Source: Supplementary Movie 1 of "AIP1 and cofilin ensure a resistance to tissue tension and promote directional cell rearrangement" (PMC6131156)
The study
The authors image the pupal wing epithelium of living Drosophila, a sheet of cells stretched along its proximal-distal (PD) axis, and test what the actin-binding protein AIP1, a cofactor of cofilin, does when cells exchange neighbours.

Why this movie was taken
It follows AIP1 over time at the cell junctions of a wild-type wing; a companion movie follows a junction that is not remodelling. Top panel: AIP1-GFP (endogenous AIP1 tagged with GFP) in grey. Bottom panel: the same field merged, AIP1-GFP in green and Dα-catenin-TagRFP, a marker of adherens junctions (cell outlines), in red. In the paper, junctions running along the anterior-posterior axis are called AP junctions (vertical) and those along the PD axis PD junctions. Live spinning-disk confocal imaging. The printed clock runs from 24:28 to 26:58, apparently hours:minutes after puparium formation; 76 frames, so about 2 min apart. Scale bar 5 µm.

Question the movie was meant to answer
Does the AIP1 signal at cell junctions change over time, where, and how does it relate to any change in the junctions themselves?

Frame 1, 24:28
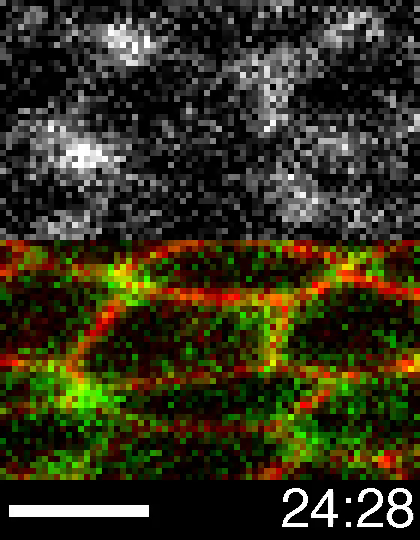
The pupal wing epithelium is a sheet whose cells are held together at their apices by adherens junctions, where cadherin, linked through α-catenin, anchors a contractile actomyosin belt. At this stage the sheet is under tension along the PD axis, and from other work its cells relax by exchanging neighbours: an AP junction shortens to a point and a new PD junction grows from it. Such remodelling requires actin to be both built and dismantled. AIP1 helps cofilin sever and disassemble filaments, so its enrichment probably marks sites of rapid actin turnover, though AIP1-GFP reports the protein's location and not its activity. The movie asks whether that location follows junction remodelling.

At 24:28 the α-catenin network is continuous, and the central cell is stretched along the PD axis, about 6–7 µm long. AIP1 is already unevenly distributed. It lies along this cell's short AP junction at one end, about 2 µm long, and gathers in patches at several vertices, while the long PD junctions carry α-catenin but little AIP1. The oblique AP junction at the cell's other end is rich in α-catenin along its middle, with AIP1 concentrated around its two ends. The signal is weak and grainy, so only these larger patches are trustworthy. One frame cannot show which junctions are shrinking.

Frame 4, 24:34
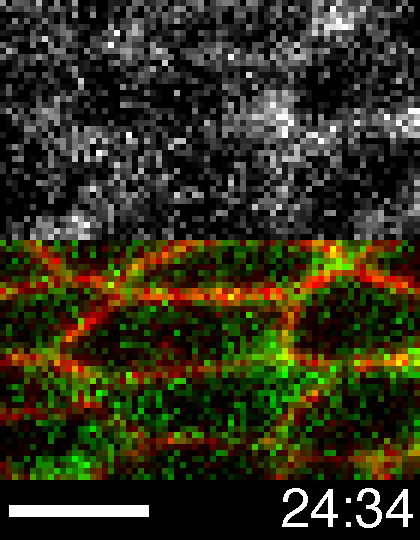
At one end of the central cell the cells are already close to exchanging neighbours, and AIP1 leaves that site within minutes. The upper AIP1 patch I placed at the end of the oblique AP junction actually lay along a separate, short oblique junction. That junction is only about 0.6–0.8 µm long from 24:28 to 24:32 and close to a four-way meeting point by 24:34, so most of its shrinking probably came before the movie; no new junction is visible yet. Its AIP1 falls by about half while α-catenin persists, so adhesion is probably retained while the actin beneath it is reorganised.

AIP1 at the oblique junction's lower end stays bright until about 24:32, then disperses. On the central cell's opposite AP junction, AIP1 dims and then gathers around the lower vertex, yet this junction remains about 2 µm long. AIP1 thus seems to bind transiently, perhaps as local actin turnover rises and falls, and its arrival does not by itself mean immediate shortening. Noise and focus shifts could contribute to these brief changes.

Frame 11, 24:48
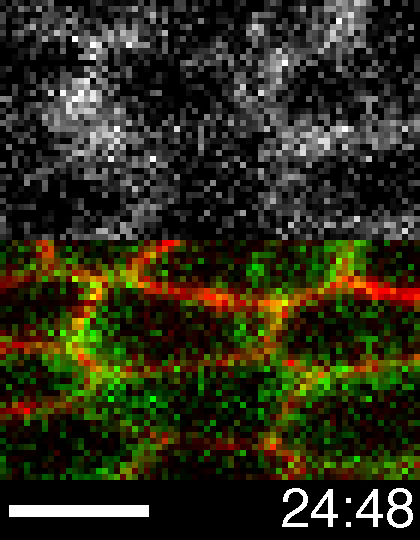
The neighbour exchange at the end of the central cell now resolves. The cells stay near a four-way meeting point until 24:44; at 24:46 a PD junction roughly 0.9 µm long separates two vertices, and at 24:48 it is about 1.3 µm, joining the central cell to the cell above it. AIP1 is modest there during the pause and rises a little as the contact opens, so turnover may serve the opening more than the waiting; the new junction must persist to count as stable.

AIP1 returns to the lower end of the adjoining AP junction, peaks at 24:36–24:38, fades, and spreads up that junction by 24:48. The junction shortens only modestly, from about 2.8 to 2.3 µm, suggesting repeated bouts of actin turnover rather than one recruitment per collapse. The short AP contact just below, flanking the cell beneath, instead lengthens from about 1 to 1.5 µm after its AIP1 fades, so a short, AIP1-rich contact can also recover.

At the far upper vertex, AIP1 stays high while the cells form an X, then stretches along what looks like a lengthening AP junction. AIP1 there probably marks remodelling without fixing its direction, although the field edge cuts this junction off.

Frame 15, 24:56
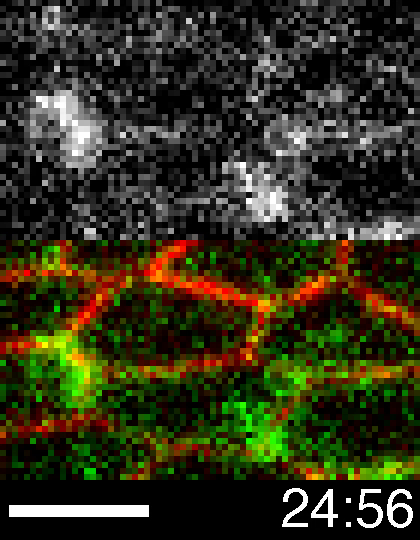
The young PD junction now draws its own AIP1 burst: AIP1 fills it at 24:50–24:52 as it extends to about 2 µm, then falls at 24:54 and is gone by 24:56. Actin probably turns over again as the new contact forms. The junction has lasted ten minutes but slips back to about 1.5 µm, so it is not clearly stable.

AIP1 also leaves the adjoining oblique AP junction, which stays rich in α-catenin and keeps its length, at about 2.5 µm. AIP1 instead builds up just below, along the AP contacts bordering the central cell and the cell beneath it, strongest at 24:56. The lower of these contacts has lengthened to about 1.8 µm by 24:52–24:54 and is not clearly shortening yet.

A second patch appears between 24:54 and 24:56 near the lower vertex of another AP junction, spreading into the cell beneath the central one. It may include cortical actin beside the junction, though a focus shift could contribute.

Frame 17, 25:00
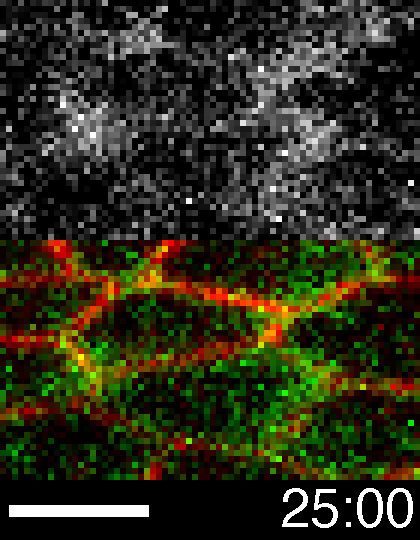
The AP contact that carried the AIP1 burst at 24:56, between the cell beneath and the cell at its side, now shortens: about 1.7 µm at 24:56, 1.5 at 24:58 and 1.1 at 25:00. AIP1 fades from it as this starts, so here recruitment comes just before contraction, which fits filaments being severed to let a contact shrink, though one case cannot show cause.

The AP junction at the central cell's other end may also be shrinking, from about 1.8 to 1.2 µm, mostly by 25:00, while its α-catenin brightens, as if adhesion complexes are being packed into less membrane. AIP1 is only modest on the junction itself, but it spreads along the contacts that meet it at both ends. The bright patch in the cell beneath disperses into a broader, weaker band that follows these contacts. One of them, running from the shrinking junction's lower vertex, lengthens from about 2 to 2.7 µm and carries AIP1 but little α-catenin. Actin is probably turning over across several adjoining contacts at once.

AIP1 returns to the young PD junction at 24:58 while it stays near 1.5 µm. Fourteen minutes on, it still persists.

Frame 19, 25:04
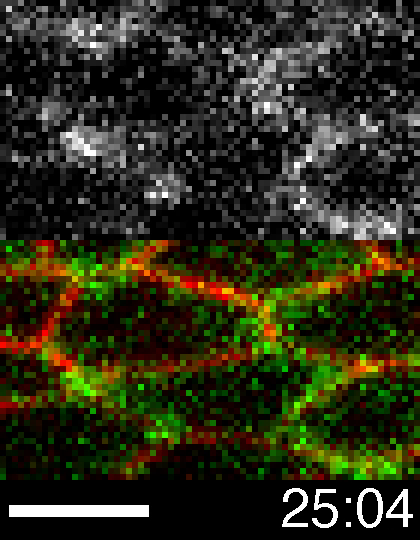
The remodelling at the young PD junction continues, and a second site may be starting. The young junction lengthens from about 1.5 to 2.1 µm. AIP1 gathers around its outer vertex only at 25:04, after most of the growth, so here actin turnover may accompany or follow extension rather than trigger it.

AIP1 builds up again at the junction where the central cell, its lower neighbour and the cell to their side meet, peaking at 25:02. The short AP contact just below, roughly 1 µm at 25:00, is close to a four-way meeting point by 25:04. The AP contact above it does not shorten. This fits local turnover accompanying collapse, but the weak α-catenin makes the vertices uncertain.

The central cell's opposite AP junction dips to about 1.2 µm, then recovers to about 1.6 µm as AIP1 collects around it. My suggestion that it was shrinking is thus weakened; it probably fluctuates. In the cell beneath, the diffuse AIP1 band resolves into a narrow line along its side contact, which keeps its length.

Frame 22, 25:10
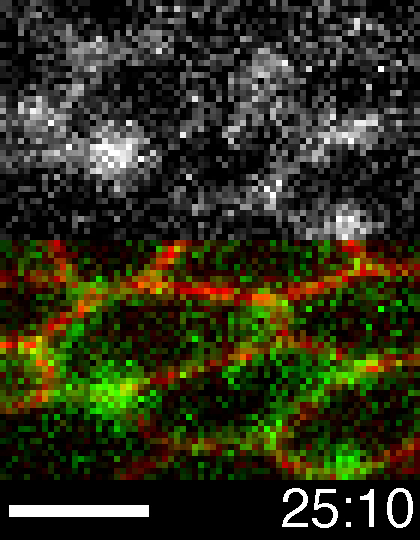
The second neighbour exchange now appears to resolve. The short AP contact that had almost collapsed by 25:04 is replaced by a PD junction between the central cell and the cell diagonally below. This parts the lower neighbour from the cell at the side. The junction is barely open at 25:06, about 1.4 µm long at 25:08 and over 2 µm at 25:10, though weak α-catenin blurs its inner end.

AIP1 stays at this site through collapse and opening. It moves with the inner vertex, becoming most intense and spreading there at 25:08–25:10. This supports actin turnover during extension as well as collapse, probably dismantling filaments as the contact is rebuilt. The broad patch may include cortical actin beside the vertex.

The AP contact just above becomes more upright without clearly shortening and gains AIP1 by 25:10. The first young PD junction persists at roughly 2–2.5 µm, now 24 minutes old. The central cell's opposite AP junction keeps its length, about 1.7 µm, despite modest AIP1.

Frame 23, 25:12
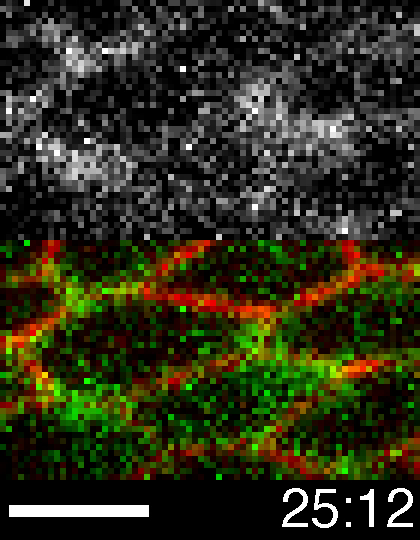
The second neighbour exchange moves from opening to spreading its AIP1 along the new contact. At 25:10 AIP1 is packed around the inner vertex; two minutes later that peak has dimmed, and a weaker band covers most of the young PD junction, now about 3 µm long. Disassembly sites are probably redistributing as the contact acquires its own actin, although some signal still lies in the adjacent cortex.

The first young PD junction is also still growing, to about 2.5 µm, with AIP1 at its outer vertex and along its length. This again links AIP1 to extension, and at 26 minutes the exchange looks increasingly secure.

At the central cell's opposite end, AIP1 shifts from around the AP junction's upper vertex to its lower part and the contact running from its lower vertex. The junction measures about 1.5 µm, within its earlier fluctuations, so this is not yet shrinkage. AIP1 meanwhile fades from the contact at the far side of the cell beneath.

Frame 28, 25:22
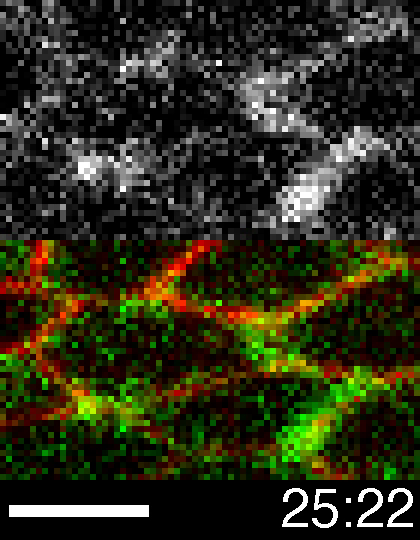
AIP1 now floods the side contact of the cell beneath, where it had faded by 25:12. A patch forms at the contact's lower end at 25:20, and by 25:22 it is a broad, intense band along most of its length. The contact had already shortened from about 3.7 to under 3 µm by 25:14–25:18 and turned more AP, and it does not shorten further during the burst. Actin disassembly may thus follow a contraction rather than start it, or prepare the next one; whether the contact now shrinks will help decide.

The central cell's nearby AP junction also gains AIP1 along its length, yet stays at about 1.6 µm and only changes its tilt.

The second young PD junction persists at 16 minutes but falls back from about 3 to 1.5–2 µm. AIP1 covers it at 25:14, drops at 25:16, returns by 25:20, then concentrates at its two ends, consistent with pulsed turnover. The first, now about 3 µm, still holds with only modest AIP1, mainly toward its inner end.

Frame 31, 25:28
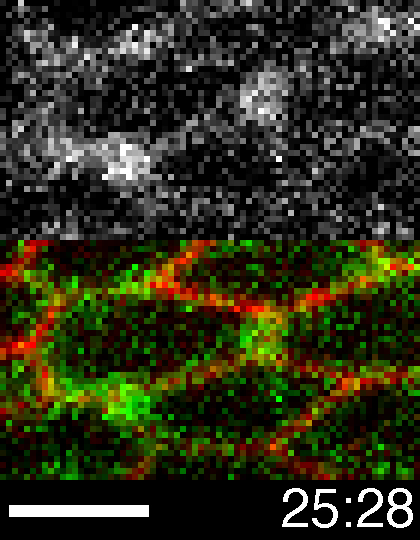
The AIP1 burst on the side contact of the cell beneath ends without a contraction. AIP1 falls sharply by 25:24, leaves a faint line at 25:26 and is nearly gone by 25:28. Meanwhile the contact stays a little over 3 µm long and its α-catenin line remains continuous. This weakens the idea that the burst was preparing shrinkage, at least within six minutes. It fits actin clearance after the earlier shortening, which would let the contact relax, though that is a guess. AIP1 persists elsewhere, so a field-wide focus loss is unlikely.

The second young PD junction regrows from about 1.6 to 2.2 µm. AIP1 shifts toward its inner vertex, spreads along it at 25:26, then peaks around that vertex at 25:28, again linking turnover to extension. The first young PD junction reaches about 3.5 µm, with AIP1 along it at 25:26. Both exchanges therefore hold.

The central cell's other AP junction keeps its raised AIP1 but becomes more upright with no lasting shortening, at about 1.5 µm.

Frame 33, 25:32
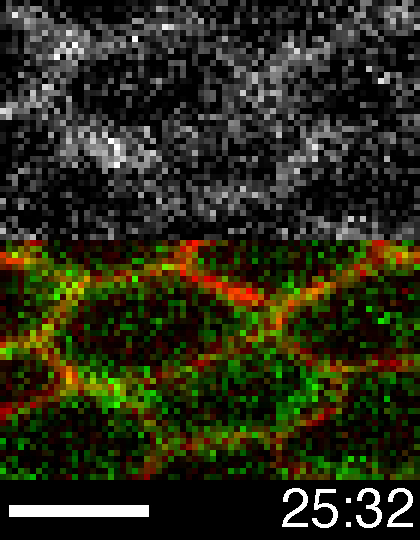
The central cell's remaining AP junction, opposite the completed exchanges, now shortens: it measures about 1.7 µm at 25:28, 1.3 at 25:30 and 1.0 at 25:32. AIP1 covers it broadly at first, narrows, then weakens as the vertices approach and spreads up the adjoining contact. Actin turnover may thus precede or accompany shortening. The junction has recovered from a similar dip before, so it is not yet committed.

AIP1 also returns beside the side contact of the cell beneath at 25:32. This time it lies mostly inside the bowed α-catenin line, suggesting turnover in that cell's cortex, although a shift between channels could contribute.

Both exchanges hold. The first young PD junction nears 4 µm with little AIP1; the second, at about 2 µm, loses its inner-vertex peak at 25:30, then regains AIP1 along its length. A separate burst at the first junction's outer vertex at 25:30 partly spreads down the neighbouring AP contact, which does not shorten.

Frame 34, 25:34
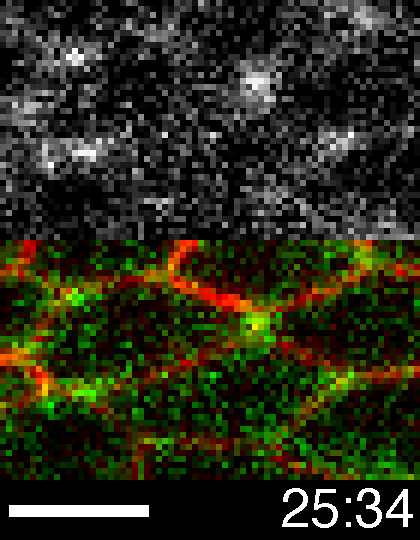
The central cell's remaining AP junction is now close to a four-way meeting point, and AIP1 has gathered tightly on it. The junction measures about 1.0 µm at 25:32 and no more than about 0.8 µm at 25:34, with its vertices hard to separate. A dispersed AIP1 signal condenses within two minutes into a patch about 1 µm wide, while AIP1 along the upper adjoining contact falls. My previous reading, that AIP1 weakens as the vertices approach, thus described only a brief dip. Cofilin–AIP1 disassembly is probably clearing actin packed into the shrinking contact, although crowding of the protein into less membrane could also brighten it. No new PD junction is visible, so recovery remains possible.

On the side contact of the cell beneath, AIP1 shifts from inside the α-catenin line to its upper vertex as the contact straightens, at roughly unchanged length. Both completed exchanges hold; AIP1 concentrates at the first young junction's outer vertex and in a smaller patch near the second's inner end.

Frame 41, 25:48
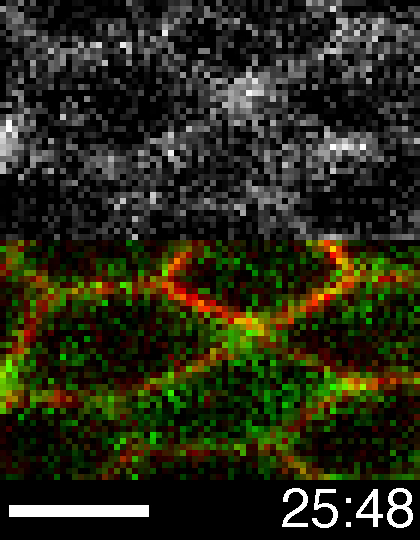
The third site stalls near a four-way meeting point instead of resolving. The central cell's remaining AP junction stays very short; it reopens to about 1 µm at 25:38–25:42, then the cells form a tight X by 25:44. AIP1 broadens over the site at 25:36, stretches along the AP axis at 25:38 and stays high through 25:44; it almost disappears at 25:46 and returns by 25:48. Actin is probably being dismantled almost continuously while the cells remain undecided. The first exchange paused without a strong burst, so AIP1 behaviour at this stage varies. No PD junction is clear yet.

AIP1 also runs down the side contact of the cell beneath, reaching its lower vertex at 25:36–25:38, and later lies around the upper vertex. The contact stays near 3–3.5 µm.

Both earlier exchanges hold, at roughly 4 and 3 µm. A strong AIP1 burst marks the second junction's outer vertex at 25:46, where a short, α-catenin-rich AP contact seems to collapse, although the field edge hides part of it.

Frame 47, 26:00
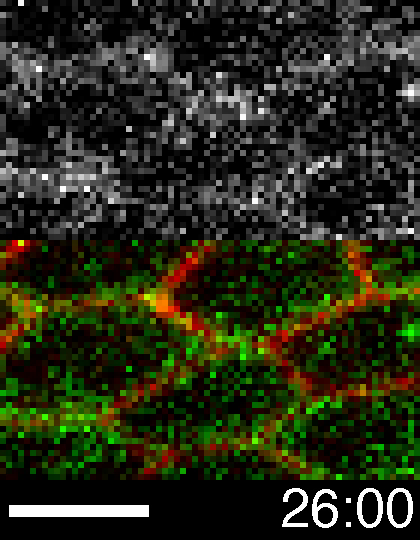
The third neighbour exchange resolves. The four cells stay in an X until about 25:52; the vertices begin to part along PD at 25:54, and a PD contact is clear at 25:56 and measures roughly 1.5–1.9 µm by 26:00. It separates the central cell from the neighbour at that end and joins the cells above and below.

AIP1 forms a broad, intense patch on the X at 25:50, tightens by 25:52–25:54, then stretches along PD. At 25:58 it becomes a bright band running past the short contact into the adjoining ones, and within two minutes it fades. Actin turnover thus peaks from the stalled stage into early opening. In other work on this wing, myosin cables come away from the adherens junction at this step and frame the reconnecting contact, with AIP1 inside the frame (PMC11496784). Disassembly probably frees that contact to spread, though myosin is not labelled here. By 26:00 the new contact carries little α-catenin, so its adhesion is probably still immature, and four minutes is too short to call it stable.

The side contact of the cell beneath shortens from about 3.3 to 2.3 µm by 25:54 and stays short, without a strong AIP1 burst along it. Both earlier exchanges hold; AIP1 again brightens along the second.

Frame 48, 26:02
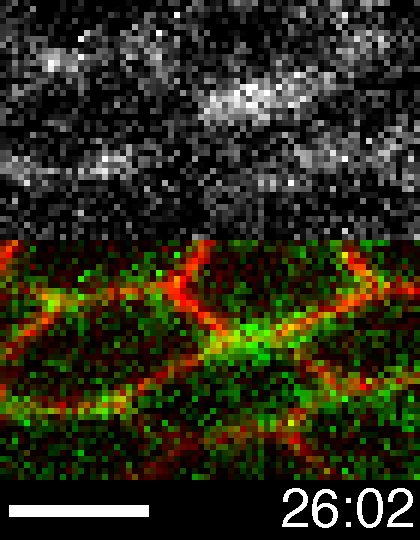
The third exchange is extending, and its AIP1 returns strongly. The new PD contact between the cells above and below grows from about 1.6 to 2.2–2.5 µm, while AIP1 floods it in an intense band and continues along the contact bordering the upper cell. The fade I read at 26:00 as the end of the turnover peak was only a brief dip. α-catenin remains weak in the middle of the contact, so cofilin–AIP1 is probably still renewing actin there before adhesion matures. Extension and AIP1 rise within the same two minutes, so the frames cannot say which leads.

The side contact of the cell beneath shortens further, from about 2.4 to 1.8 µm, with diffuse AIP1 around its upper vertex rather than a band along it. It may be the next to collapse, though its vertices are faint.

Both earlier exchanges hold. AIP1 collects at the first young junction's outer vertex and, on the second, shifts from a broad spread toward its inner vertex.

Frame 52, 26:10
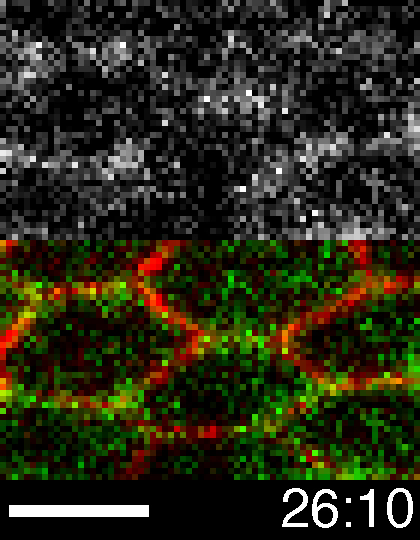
The third exchange holds and lengthens, now 14 minutes after opening, and its AIP1 keeps pulsing. The new PD contact pauses or slips back slightly, from about 2.2 to 1.9–2.1 µm at 26:04–26:06, then reaches 2.8–3.0 µm by 26:10. AIP1 drops at 26:04, returns as a compact patch on the contact at 26:06, slides toward its outer vertex and into the adjacent cortex of the cell beneath at 26:08, then thins to a weaker band along it. Growth resumes with or just after this pulse, so turnover may clear actin that would otherwise restrain the contact. α-catenin there remains weaker than on the flanking contacts, so adhesion is probably still maturing.

The side contact of the cell beneath does not collapse as I suggested: it returns to about 2.4 µm, with AIP1 at its upper vertex at 26:08, then along it. AIP1 also regathers around the second young junction's inner vertex by 26:10. Both earlier exchanges hold.

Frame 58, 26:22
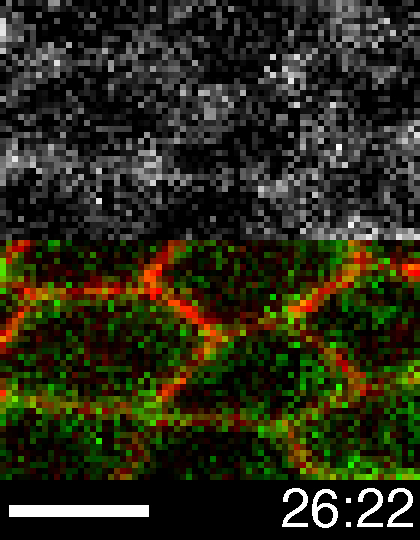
The third exchange holds, while a fourth contact may be collapsing. The new PD contact tilts but stays about 2.7–3.1 µm long, now 26 minutes old. AIP1 floods it as an arc at 26:14, becomes a dense patch at 26:16, packs around its outer vertex at 26:18, then thins. This strong pulse brings no net growth, so actin turnover here may maintain or rebuild the contact's cortex rather than drive each extension. α-catenin along it brightens toward 26:18 but is back to little more than half that of the flanking contacts by 26:22, so its adhesion is not visibly maturing.

The oblique contact beyond that outer vertex lengthens from about 2.2 to 3.3 µm, with AIP1 along it early. The side contact of the cell beneath dips to about 1.6 µm at 26:12, then reaches nearly 3 µm, again recovering.

Below the second junction's inner vertex, a short AP contact shrinks from about 1.3 µm to near a four-way point by 26:22. AIP1 peaks there at 26:14, before most shortening, then regathers. Faint α-catenin keeps this tentative. All three exchanges hold.

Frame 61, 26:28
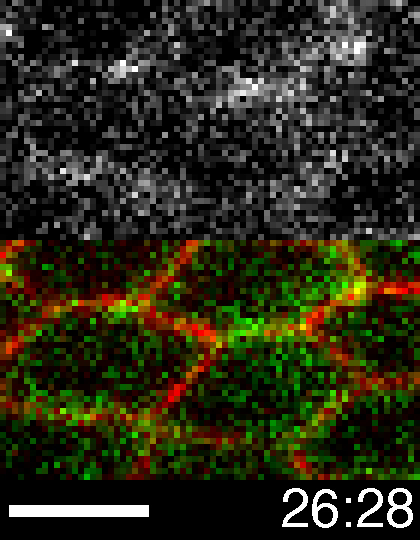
The fourth candidate site stalls while its AIP1 surges and fades. At 26:24 AIP1 runs along the second young PD junction and turns down the AP contact below its inner vertex; by 26:26 it forms a broad band over the junction's inner part and that vertex, then dims by 26:28. The short AP contact reads at most about 0.5–0.9 µm with no clear new PD contact, so it hovers near a four-way point, neither resolved nor recovered.

The third PD contact still holds at about 3 µm, 32 minutes old. AIP1 is low there at 26:24, gathers at its outer vertex at 26:26, then floods it at 26:28 with at most slight growth, again suggesting cortical upkeep. α-catenin is still weak in its inner half, so maturation is incomplete.

The first young junction falls back from about 4.4 to 3.5 µm, and AIP1 reaches its inner vertex only at 26:28, after most of the shortening. In the cell beneath, AIP1 bursts at the side contact's lower vertex at 26:24 without any shortening, then spreads weakly as the contact lengthens slightly, from about 3 to 3.3 µm.

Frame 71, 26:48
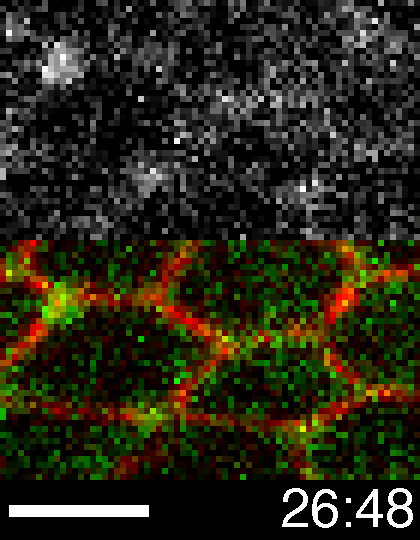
The fourth site now tips into a neighbour exchange. The cells hover near a four-way point through 26:40, with a dense AIP1 patch there at 26:32 and AIP1 along the second young PD junction at 26:40. From 26:42 to 26:48 the vertices lie about 0.7–1.2 µm apart along PD in four successive frames, so the central cell appears to touch the next cell down, parting the cell beneath from the cell diagonally below. AIP1 stays raised on this opening until 26:46, then dims. The contact is not growing and its α-catenin is faint, so the exchange is not secure, but repeated AIP1 pulses before opening resemble the third exchange.

The third PD contact slips to about 2.1–2.6 µm between 26:32 and 26:36, when AIP1 is low at first, then regrows to about 3.2 µm. AIP1 visits its inner vertex at 26:34, its outer at 26:36–26:38 and both ends at 26:42, then thins. This again fits turnover during regrowth, not upkeep alone. At 52 minutes the exchange holds, though α-catenin remains uneven.

The first junction also holds, at about 3.5 µm, despite a strong AIP1 burst at its outer vertex at 26:48. The side contact shortens to under 3 µm, within its earlier fluctuations.

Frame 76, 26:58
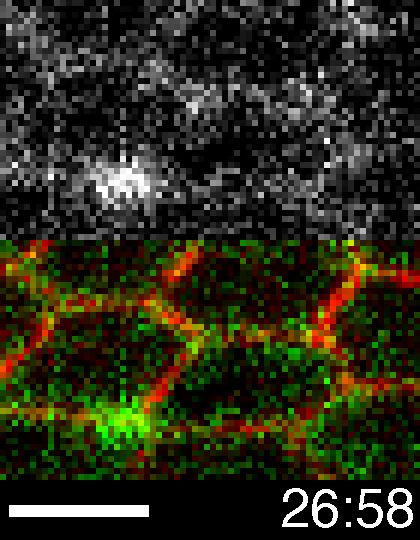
The opening at the fourth site reverses. At 26:50 the central cell loses its brief touch with the next cell down, and a short AP contact between the cell beneath and the cell diagonally below reappears. After an X at 26:52 it measures about 0.6–0.9 µm through 26:58. AIP1 is lowest here at 26:50, as the opening closes, gathers at the lower end of the contact between the central cell and the cell beneath at 26:54, falls at 26:56, then floods the site and the adjoining end of the second young PD junction in a patch about 2 µm wide at 26:58. A new contact of about 1 µm can thus apparently be undone, and actin disassembly is probably surging again at a stalled vertex, though faint α-catenin leaves these short lengths uncertain.

The third PD contact lengthens from about 3.3 to 4.2 µm, mostly after 26:54. AIP1 bursts near its outer end at 26:50, spreads to both ends, then thins along it. Its α-catenin stays patchy, still only about half to four-fifths of that on the flanking contacts, so adhesion has not visibly caught up with its length.

All three exchanges hold. Overall, AIP1 pulses through collapse, stalling and extension, but also visits contacts that merely fluctuate: it accompanies remodelling without predicting its outcome.

